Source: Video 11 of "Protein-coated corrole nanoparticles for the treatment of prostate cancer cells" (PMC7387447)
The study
The authors make nanoparticles with a core of a gallium corrole, (2)Ga, coated with human serum albumin (HSA), and test how cultured human DU-145 prostate cancer cells handle them and respond to them.

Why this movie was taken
It is part of the tests of what the albumin coat does during uptake. Live DU-145 cells in regular medium were given 20 µM (2)Ga/HSA-FITC nanoparticles, whose HSA carries the green dye FITC, and imaged immediately afterwards; no wash is mentioned. This movie is the HSA-FITC channel, shown in greyscale as a single panel, so brightness reports the labelled albumin, not the corrole (a companion movie shows the (2)Ga signal). The channel is taken from the main text; nothing is printed in the frames. GE IN Cell Analyzer 2000 fluorescence microscope, ×10 objective, 10 min in 21 frames (about 30 s apart if evenly spaced). No scale bar or clock.

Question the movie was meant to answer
Where is the FITC-labelled albumin relative to the cells after the nanoparticles are added, and does this change over time?

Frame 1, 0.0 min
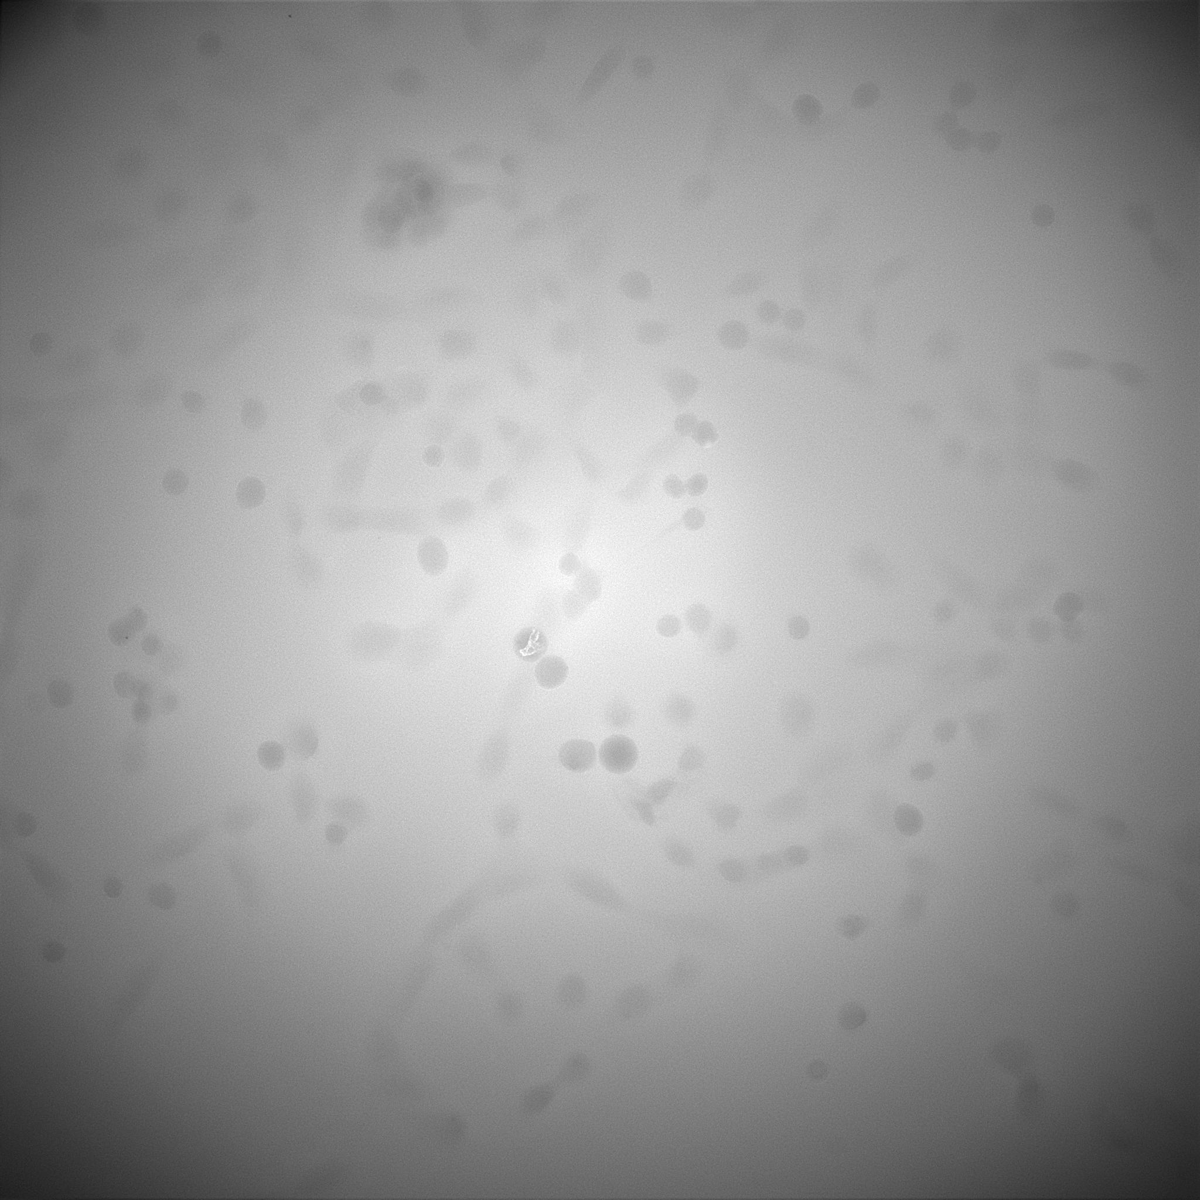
DU-145 cells, an adherent human prostate cancer line, have just been bathed in nanoparticles whose gallium corrole core is wrapped in FITC-labelled albumin. Cells generally take up albumin by endocytosis, including macropinocytosis, and either degrade it in lysosomes or recycle it. The hydrophobic corrole could therefore enter inside its coat, or leave the coat outside and cross the membrane by itself. This channel follows only the albumin, so it tests whether the coat goes in.

At the start, almost all the albumin is in the medium and the cells exclude it: they appear as dark shapes in a fluorescent bath. Rounded cells, probably loosely attached, dividing or dying, are darkest because their height displaces more labelled medium; spread, elongated cells leave only faint shadows. Their intact membranes are probably what holds the protein out. Most cells show no bright rim or puncta, so there is no sign of strong surface binding or uptake, although widefield glare from the medium could hide small amounts. One rounded cell near the centre carries bright, irregular strands, and a small bright patch edges another cell in a nearby pair. These are probably albumin aggregates on the surface or on damaged cells, but this view cannot separate surface from interior.

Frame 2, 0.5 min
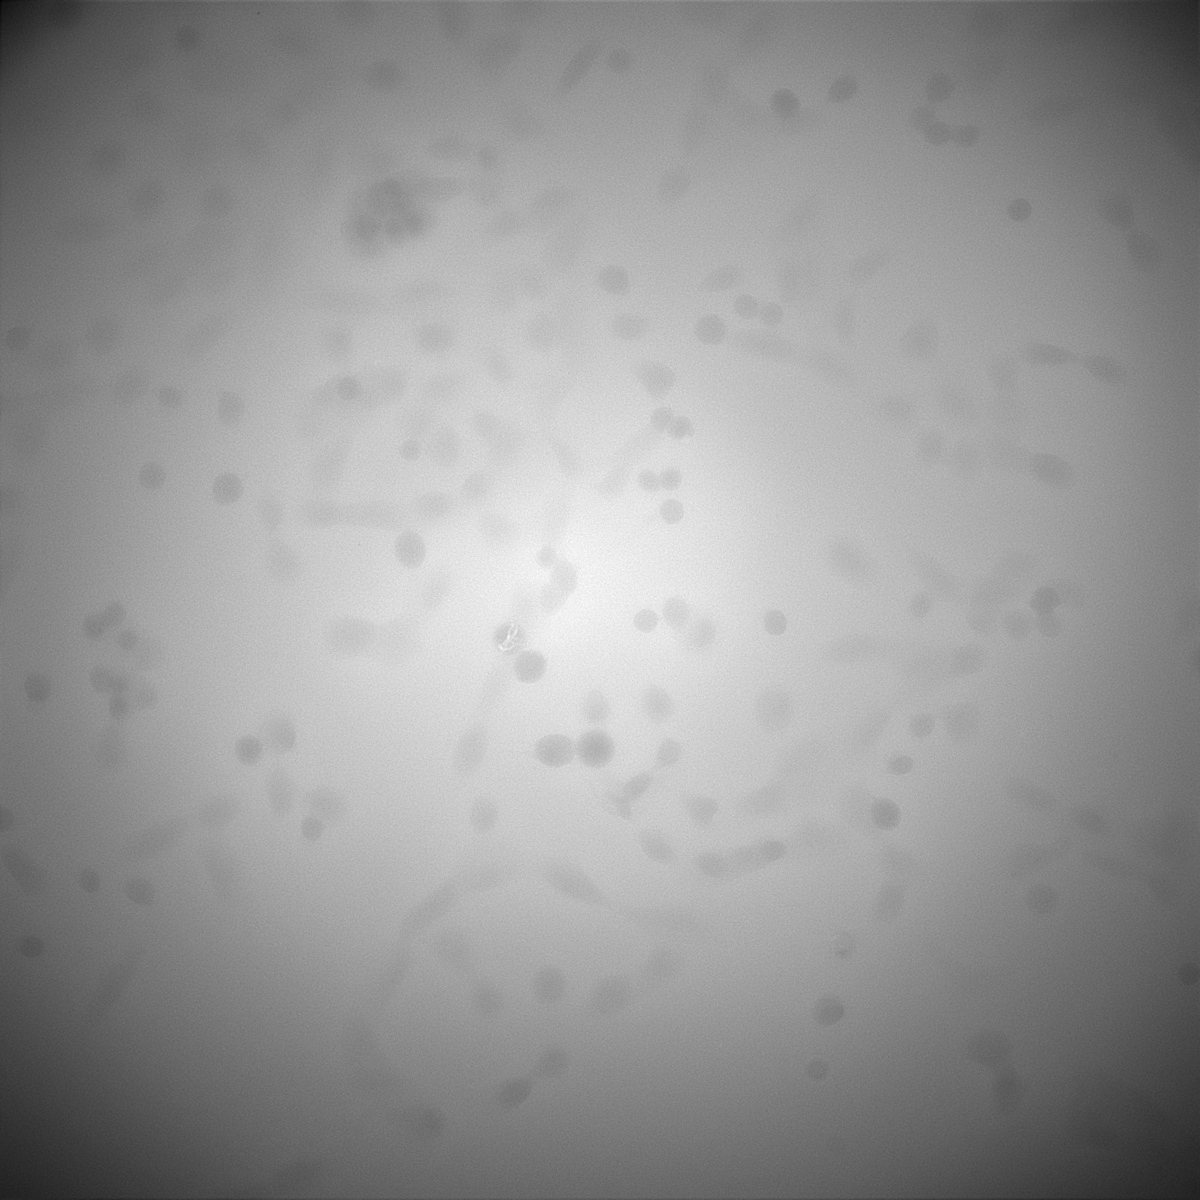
The cells still keep the albumin outside half a minute on. Rounded cells remain dark, spread cells remain faint shadows, and none has visibly filled or gained a bright rim. This suggests that membranes are intact and that the coat does not bind strongly. It does not rule out endocytosis, because early vesicles would be small, few and hidden by glare from the labelled medium at this magnification.

Nearly all cells shift together, so this is movement of the field and not migration. Against that shift, the multicellular clump changes its outline and a rounded cell in the lower part of the field changes position relative to its neighbours. Both are probably weakly attached and rocking or drifting in the medium.

The strands stay with the same rounded cell, slightly softer, as expected of a stuck aggregate. The patch on the paired cell has nearly vanished; slight defocus, rotation or detachment could explain that as well as internalization.

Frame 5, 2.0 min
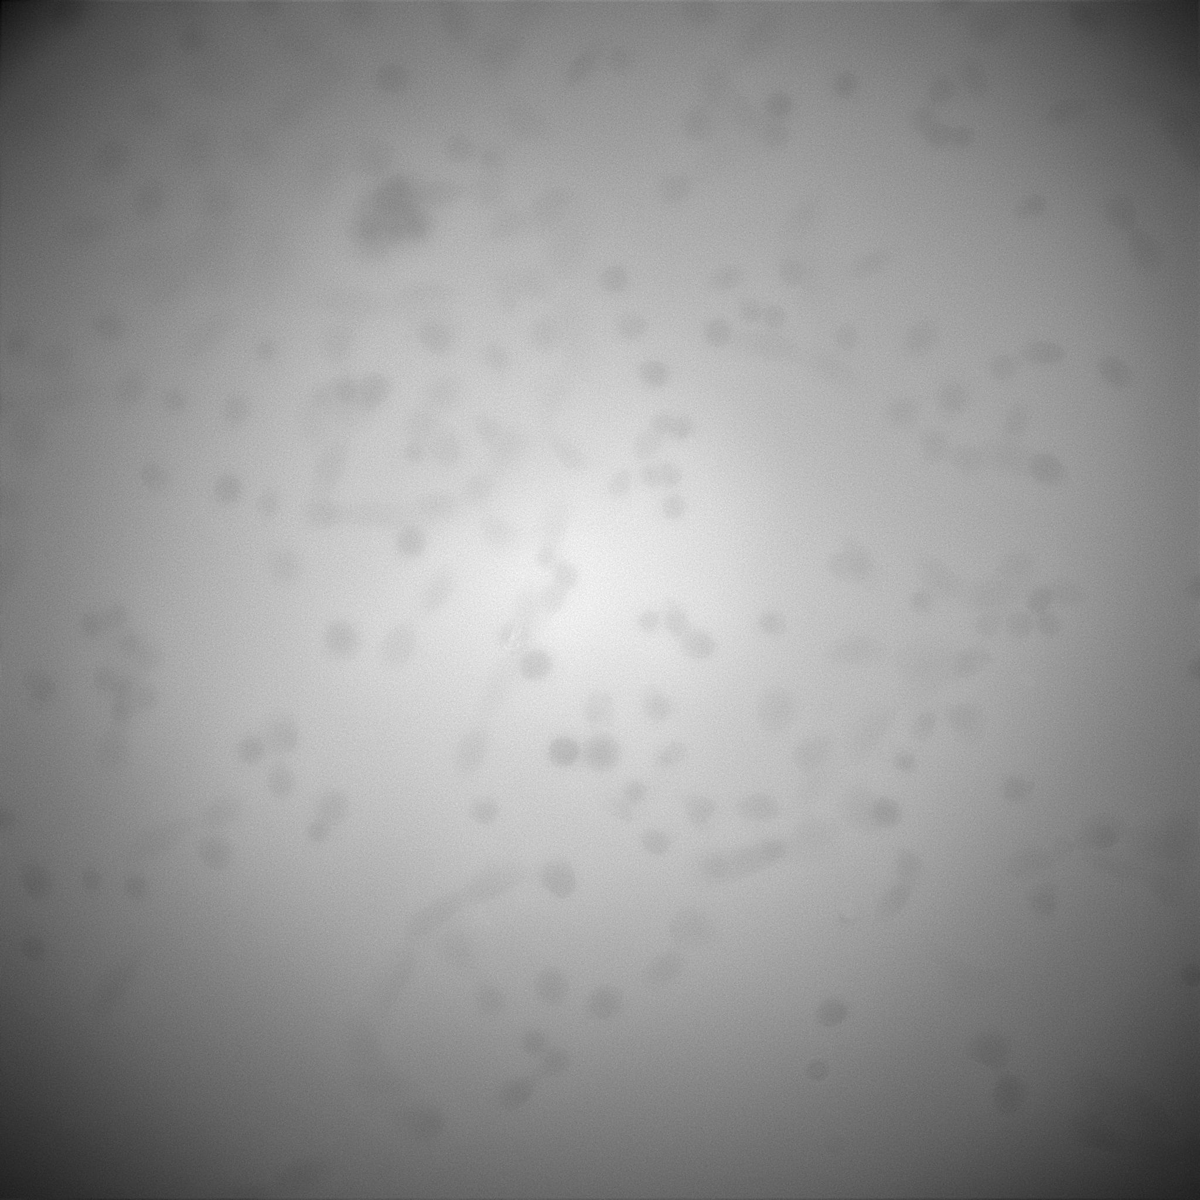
Many spread cells are now retracting and rounding up, while the albumin still stays outside them. Several elongated shadows shorten into compact, darker discs, including a cell below the rounded pair and another to the left of the strand-bearing cell, both nearly round by 1.5 min. They stay close to their original positions, so these are probably the same cells pulling in and growing taller, displacing more labelled medium. Some, such as the long arched shadow in the lower field, remain extended.

Rounding this fast probably means actomyosin contraction with weakening adhesions, too many cells at once for mitosis. Corrole toxicity, light-driven damage sensitized by the corrole, or stress from cooling or medium addition could cause it; this channel cannot tell them apart.

No cell shows clear filling with albumin. Many already rounded cells look paler and softer, but defocus could explain that as well as albumin entry. The strands and their host cell also fade, without evidence of internalization.

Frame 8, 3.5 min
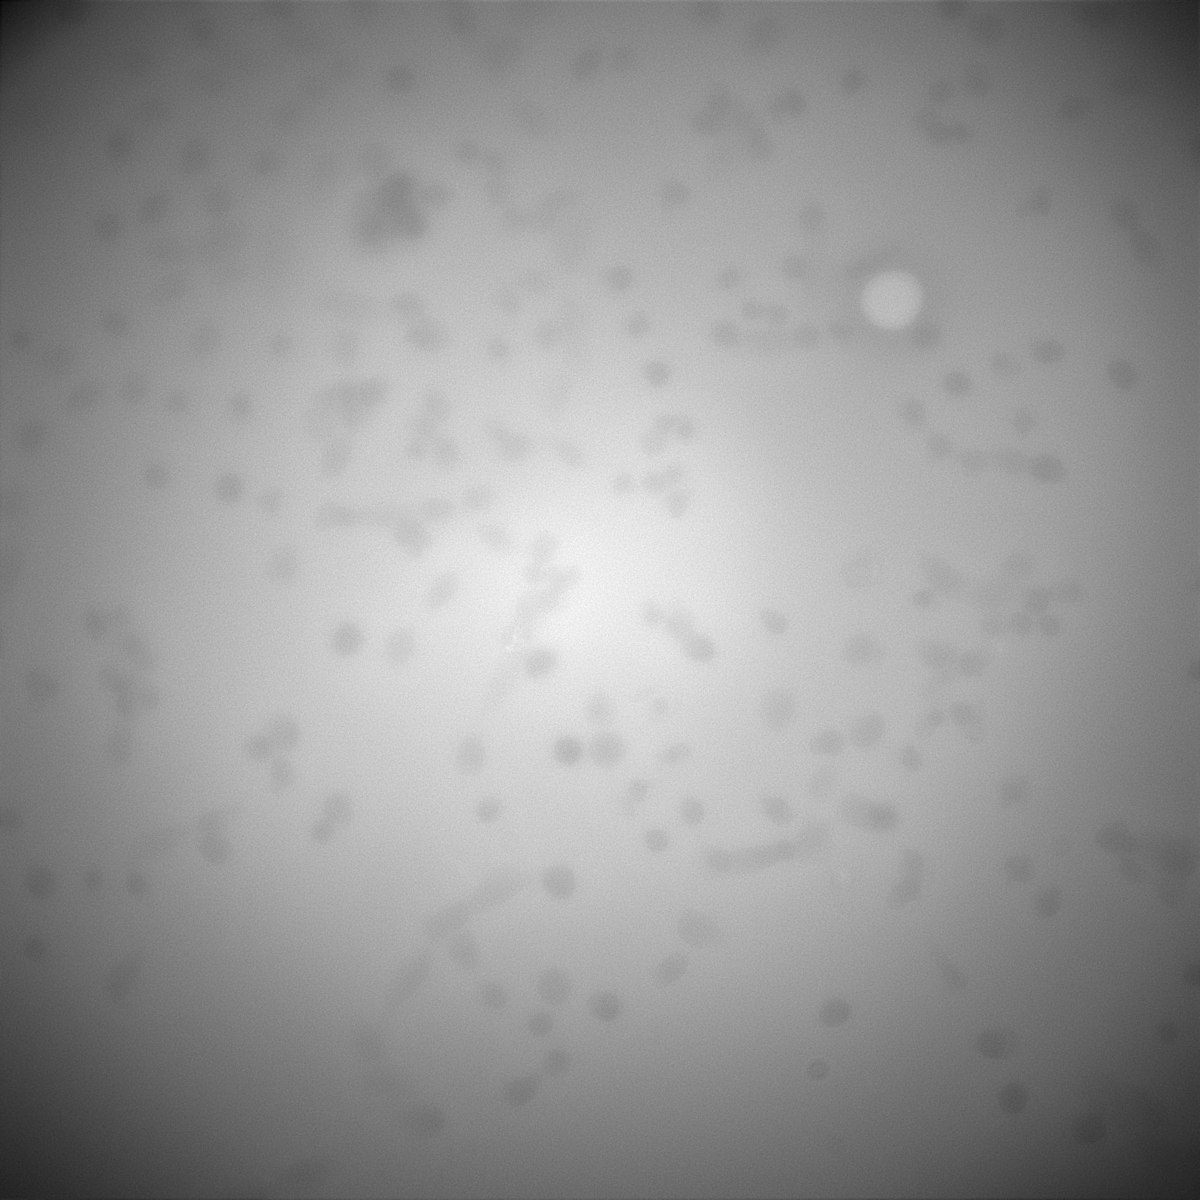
The DU-145 cells keep retracting, and most still exclude the albumin. The elongated cell below the strand-bearing one draws in to a round body. An elongated cell toward the right becomes a compact disc, and parts of the long arched shadow shrink into separate segments. This continued contraction supports a culture-wide stress response, its trigger still unresolved.

Two cells behave differently. One right of centre is a clear dark disc at 3.0 min and nearly disappears by 3.5 min, while another above and right of the rounded pair fades more gradually. Because their neighbours keep their contrast, these may be cells whose membranes have begun to leak albumin in, although detachment or local defocus would look similar.

A uniform bright disc, about twice a rounded cell's width, appears abruptly in the upper right after only a faint trace at 3.0 min. No distinct rounded cell occupied that spot earlier, so it is probably a floating, out-of-focus albumin aggregate; a swollen, albumin-filled dying cell is less likely.

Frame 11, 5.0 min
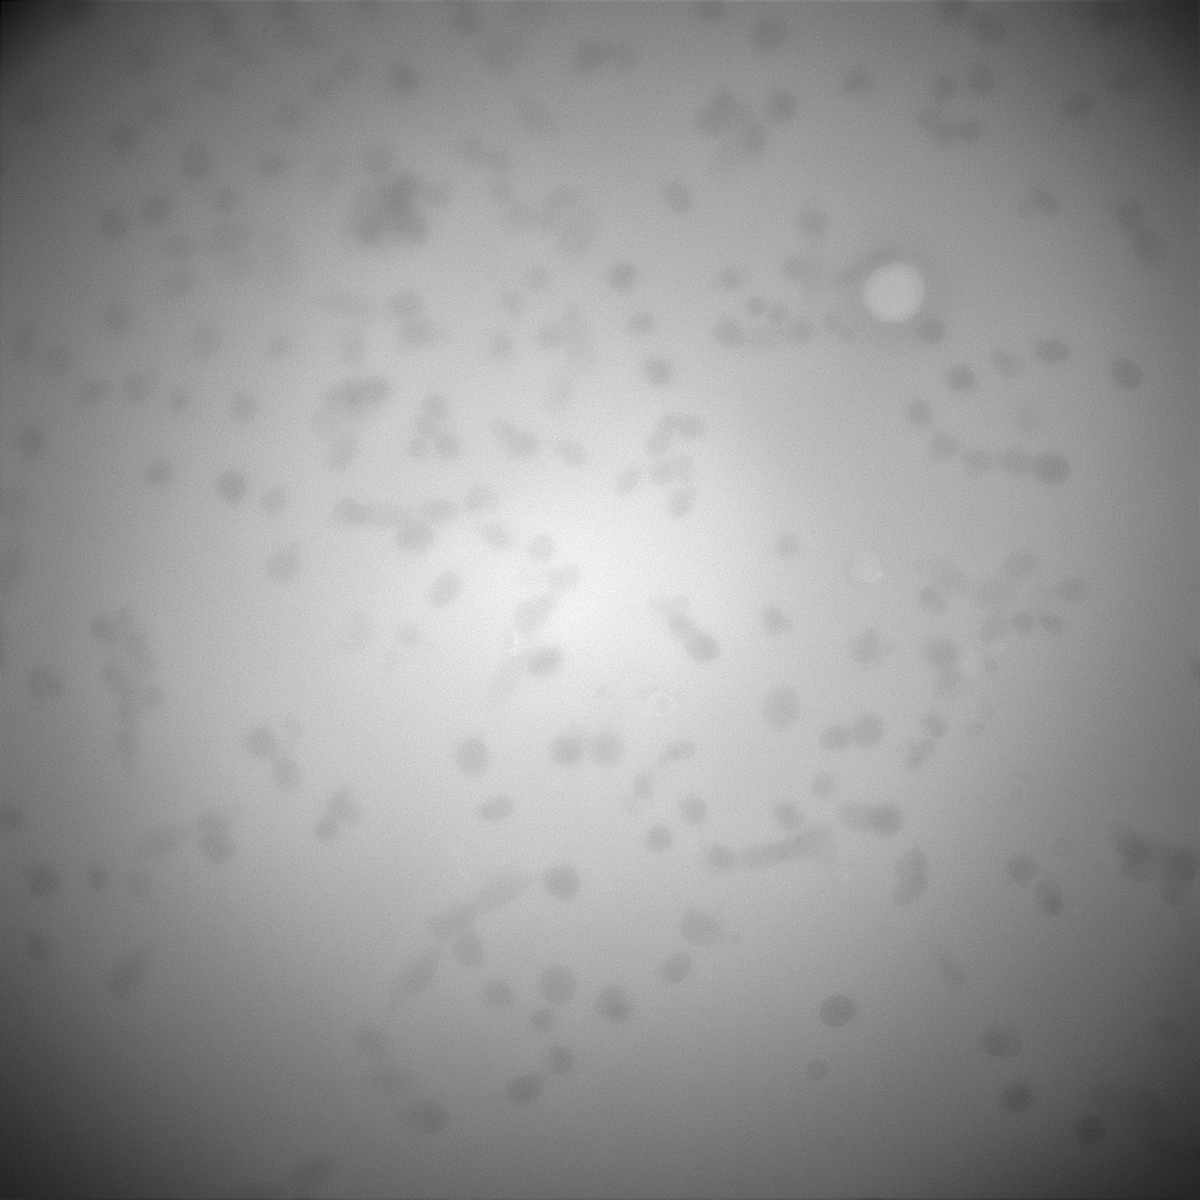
The DU-145 cells keep rounding, and those already round now appear to swell. Elongated shadows still draw in, including one right of centre that becomes a compact, knobbly body, probably blebbing. Round cells that still exclude albumin mostly enlarge, by about 7% in outline over 1.5 min, and their shadows deepen by about a quarter. Outline edges do not sharpen, so refocusing is a poor explanation; each cell is probably displacing more medium because it gains volume as well as height.

A few cells seem to lose their barrier to the albumin. The cell right of centre that had lost its dark contrast by 3.5 min reappears as a pale, rimmed patch from 4.0 min and is brighter than the medium by 5.0 min. Below the centre, a small shadow gains a bright, irregular rim by 4.5 min, and its larger neighbour fades from a dark disc to faint traces. Left of centre, one dark disc almost vanishes and another pales. Leakage alone would only match the medium, so the excess probably means albumin sticks to exposed contents of dying cells; lensing could mimic a rim.

The large bright disc keeps its size and its place among the cells, so a freely floating aggregate now looks unlikely; a settled droplet, bubble or swollen dead cell remains possible.

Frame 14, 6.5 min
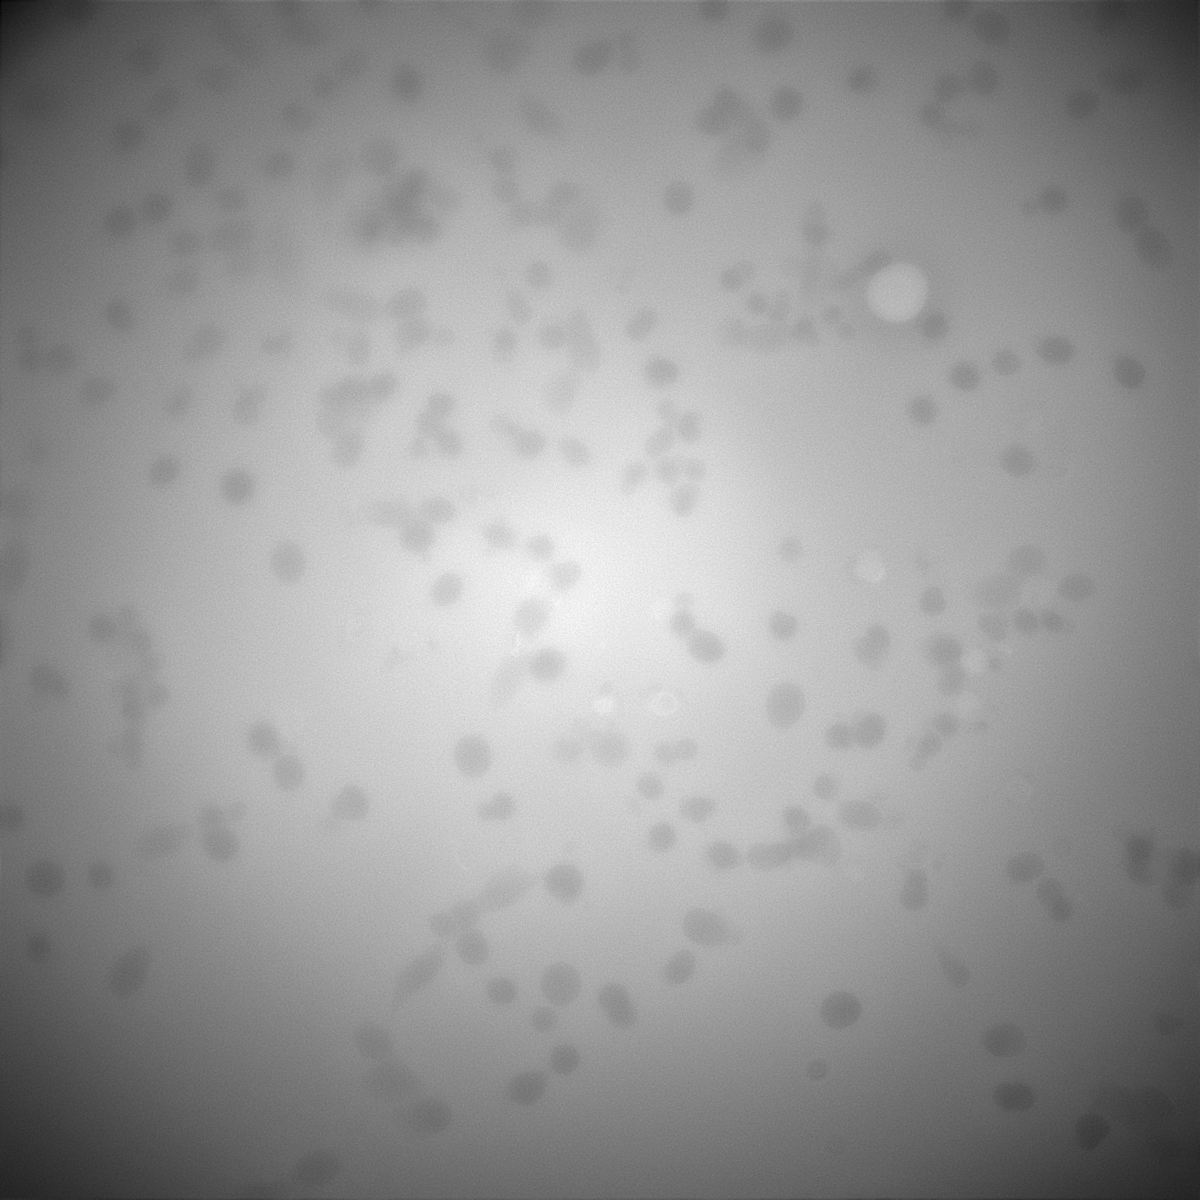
The DU-145 cells keep swelling, and more of them lose their barrier to albumin, usually within a minute. Round cells that still exclude the protein enlarge by about 12% in outline over this interval while their shadows deepen. Known necrotic death couples volume gain, blebbing and membrane rupture (PMC3513597), so these cells are probably taking on water before they fail.

A dark rounded cell above the centre still excludes albumin at 5.5 min but is nearly invisible by 6.0 min, while its neighbours stay dark. In the short row of cells toward the right, members fade at different times until one distinct cell remains. The pair below the centre also pales. Such abrupt, cell-by-cell loss of exclusion fits membrane rupture and flooding with medium better than endocytosis, which would more likely build up as puncta in cells that still look dark. Detachment could explain cells that leave no trace.

Other cells go beyond matching the medium: of the two below the centre, the once larger one is now a compact bright body and the smaller keeps its bright ring, and new bright patches appear in the cluster at right. This supports albumin binding to dying cells or their remnants. Small dark bodies persist beside some, probably sealed blebs. Most cells still exclude albumin. Corrole toxicity or corrole-sensitized light damage may drive this, but this channel cannot show which.

